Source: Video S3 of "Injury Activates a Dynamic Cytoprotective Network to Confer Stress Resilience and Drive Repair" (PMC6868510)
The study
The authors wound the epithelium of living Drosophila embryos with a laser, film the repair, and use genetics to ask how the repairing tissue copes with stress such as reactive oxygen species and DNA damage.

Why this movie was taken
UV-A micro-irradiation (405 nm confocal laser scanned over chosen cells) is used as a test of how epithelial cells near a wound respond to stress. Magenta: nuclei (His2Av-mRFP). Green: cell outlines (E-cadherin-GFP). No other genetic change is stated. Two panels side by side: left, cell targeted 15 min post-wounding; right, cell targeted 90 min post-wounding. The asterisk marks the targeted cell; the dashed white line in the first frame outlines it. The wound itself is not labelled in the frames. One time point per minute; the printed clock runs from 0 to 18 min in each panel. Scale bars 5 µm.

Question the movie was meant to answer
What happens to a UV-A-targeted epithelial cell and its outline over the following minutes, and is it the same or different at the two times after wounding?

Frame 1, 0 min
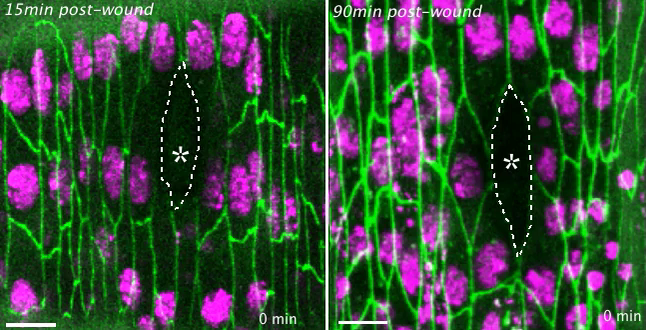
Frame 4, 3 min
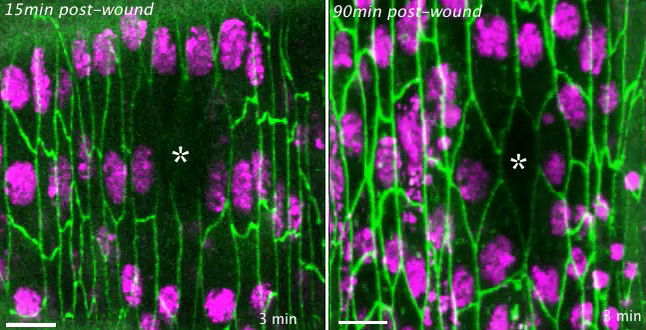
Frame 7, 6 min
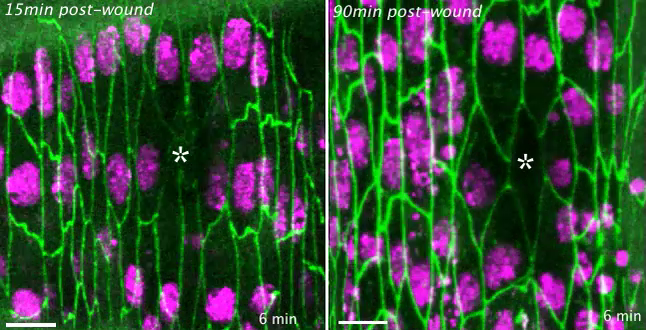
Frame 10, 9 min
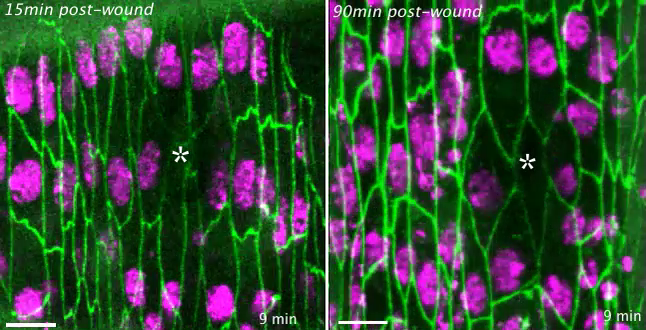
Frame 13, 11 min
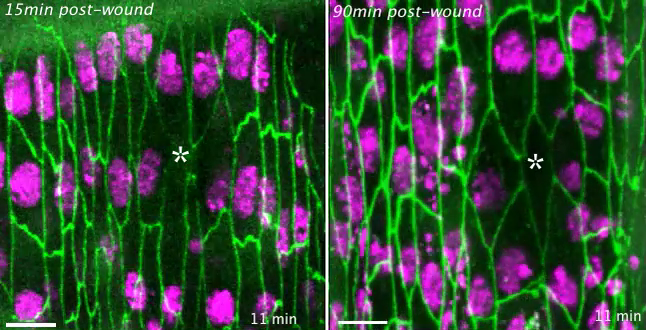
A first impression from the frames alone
Apical collapse starts within about 3 min and is nearly complete by 11 min, which is fast for a classical caspase-driven extrusion. Seen: the neighbour junction has entered the old territory by 3 min, and under 3 µm remains between the closing ends at 11 min. Established: apoptotic delamination usually needs tens of minutes or longer from insult to closure. Inference: the target may lose cortical stiffness, volume or adhesion acutely, or neighbours may respond to a fast signal such as calcium, before any death programme runs. The 15 min tissue may also already be primed by the wound.

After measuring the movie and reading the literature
UV-hit cell nearly closes within ten minutes
In one fly embryo, a skin cell hit with a near-UV laser began to lose its surface within about 3 minutes and its neighbours nearly met over it by about 10 minutes; the paper already shows this in still frames, along with a similar, slightly slower closure in unwounded tissue.

What triggers the first movement cannot be tested here: these cells have no caspase, calcium, myosin or membrane-integrity signal.

The movement itself is real, in one cell of one. A cell in the embryonic epidermis was irradiated at 405 nm 15 min after a wound. The upper neighbour junction has advanced about 0.4 µm by 2 min and about 2 µm by 3 min; the gap between closing ends falls from 13-14 µm at 1 min to about 7 µm at 4 min and 2.3-2.6 µm at 10-11 min (eye check). Nuclei nearby drift at most 0.7 µm by 10 min. Bleaching blurs the start by about a minute, the tracker loses the faint tips in several frames, and the asterisk hides the very end. The one cell in the 90 min panel keeps its length, about 17 to 16 µm.

Does the recent wound cause this? No: both measurable unwounded cells in Video S2 also shrink from the first minutes. They are not exactly as fast. The clearer one falls from about 16 µm to 12.9 µm at 3 min and 5.0 µm at 10 min, about 30% of its length, against about 17% in the wounded embryo. With one cell against two, of different widths, a modest wound speed-up is neither shown nor excluded. Figure 2B and 2F already print the unwounded cell and this cell shrinking at 0, 5, 10 and 15 min, and the text describes both as rapidly rounding up and delaminating. What is left is only the finer timing.

Is it too fast for caspases? Undecided. Clock 0 follows a standard pulse of 120 scans by an unstated delay. AnnexinV rises weakly in the first frames, but a scaling jump and uncertain frame spacing prevent an onset (Figure S2D). The group's earlier work found rapid extrusion with an actin cable and cleaved-caspase-3-positive corpses, even in embryos lacking reaper, hid and grim. In the pupal notum, p35 strongly slows caspase-9-driven extrusion and the process lasts tens of minutes, so this cell is fast by comparison, at another stage and after harsher damage.

One published cell hit 45 min after wounding shrinks by 5-15 min and then re-expands by 40 min (Figure S2H). Early shrinkage is thus not in itself commitment to death. That fits an acute contractile response, an inference only.

Verdict: observation confirmed and already in the source; wound priming not needed; mechanism untested; low interest.

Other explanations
1) Wound priming as the cause of collapse: against, unwounded cells also collapse (2 of 2); about 3%. Wound priming as a modest speed-up: not excluded, since the 15 min cell is nearer closure at 10 min (17% against about 30% of start length), but n=1 against 2, the unwounded left cell is much wider, and embryos differ; about 15%. 2) Bleaching recovery mistaken for ingrowth: bleaching is real, converging branches and the non-closing 90 min cell argue against; about 4%. 3) Drift or focus: about 1%. 4) Effector caspases start the movement: about 50%; clock 0 is already after irradiation (120 scans standard; bleached at clock 0) with unstated delay; AnnexinV is faintly up in the first 1-3 frames, but is not a caspase assay. 5) Acute necrosis or leakage: about 20% contribution; no permeability dye; cleaved caspase-3 and macrophage uptake in the group's work argue against pure necrosis. 6) Calcium-driven neighbour closure: cannot be judged here.

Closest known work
Nearest: PMC6868510 (source, opened), which prints this very cell at 5 min steps; what is left is only the minute-by-minute gap and the start at 2-3 min. PMC4912690 (opened; same group, 2016): 405 nm pulse on one embryonic epithelial cell, rapid extrusion by actin cable, cleaved-caspase-3 corpses, still works in H99; no rate in the passages read, no wound-time comparison. PMC9233712 (opened): fly pupal notum, extrusion described with a first 20 min and late actomyosin in the last 10 min; p35 dramatically slows caspase-9-driven extrusion; microtubule regrowth changes apical area in about 4 min; different stage and trigger. PMC7810754 (opened): UV-laser-killed MDCK cells, basal sealing in 30 min before apical closure, neighbour movement coincides with caspase-3 rise; slower, cultured cells. PMC5665469 (opened): laser-damaged zebrafish cells extruded by an actomyosin ring; no matching rate in passages read.

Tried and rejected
My first version said unwounded cells close 'equally fast' and meet by 9-10 min; remeasuring gives about 5 µm still open at 10 min, so this is narrowed to similar but somewhat slower. Threshold segmentation of the hole in Video S2 failed because the bleached interior brightens. First junction tracer wandered. AnnexinV rises 0.4 to 5.7 over frames 45-48, then jumps at frame 49 with background 3.9 to 11.4, a display or gain change or a skipped interval; the panel has 11 changes while Figure S2D runs to 14 min, so one minute per frame is not certain there and no onset is claimed. ROS panel could not be timed because its target outline is unclear. Searches gave no paper on exactly this timing.

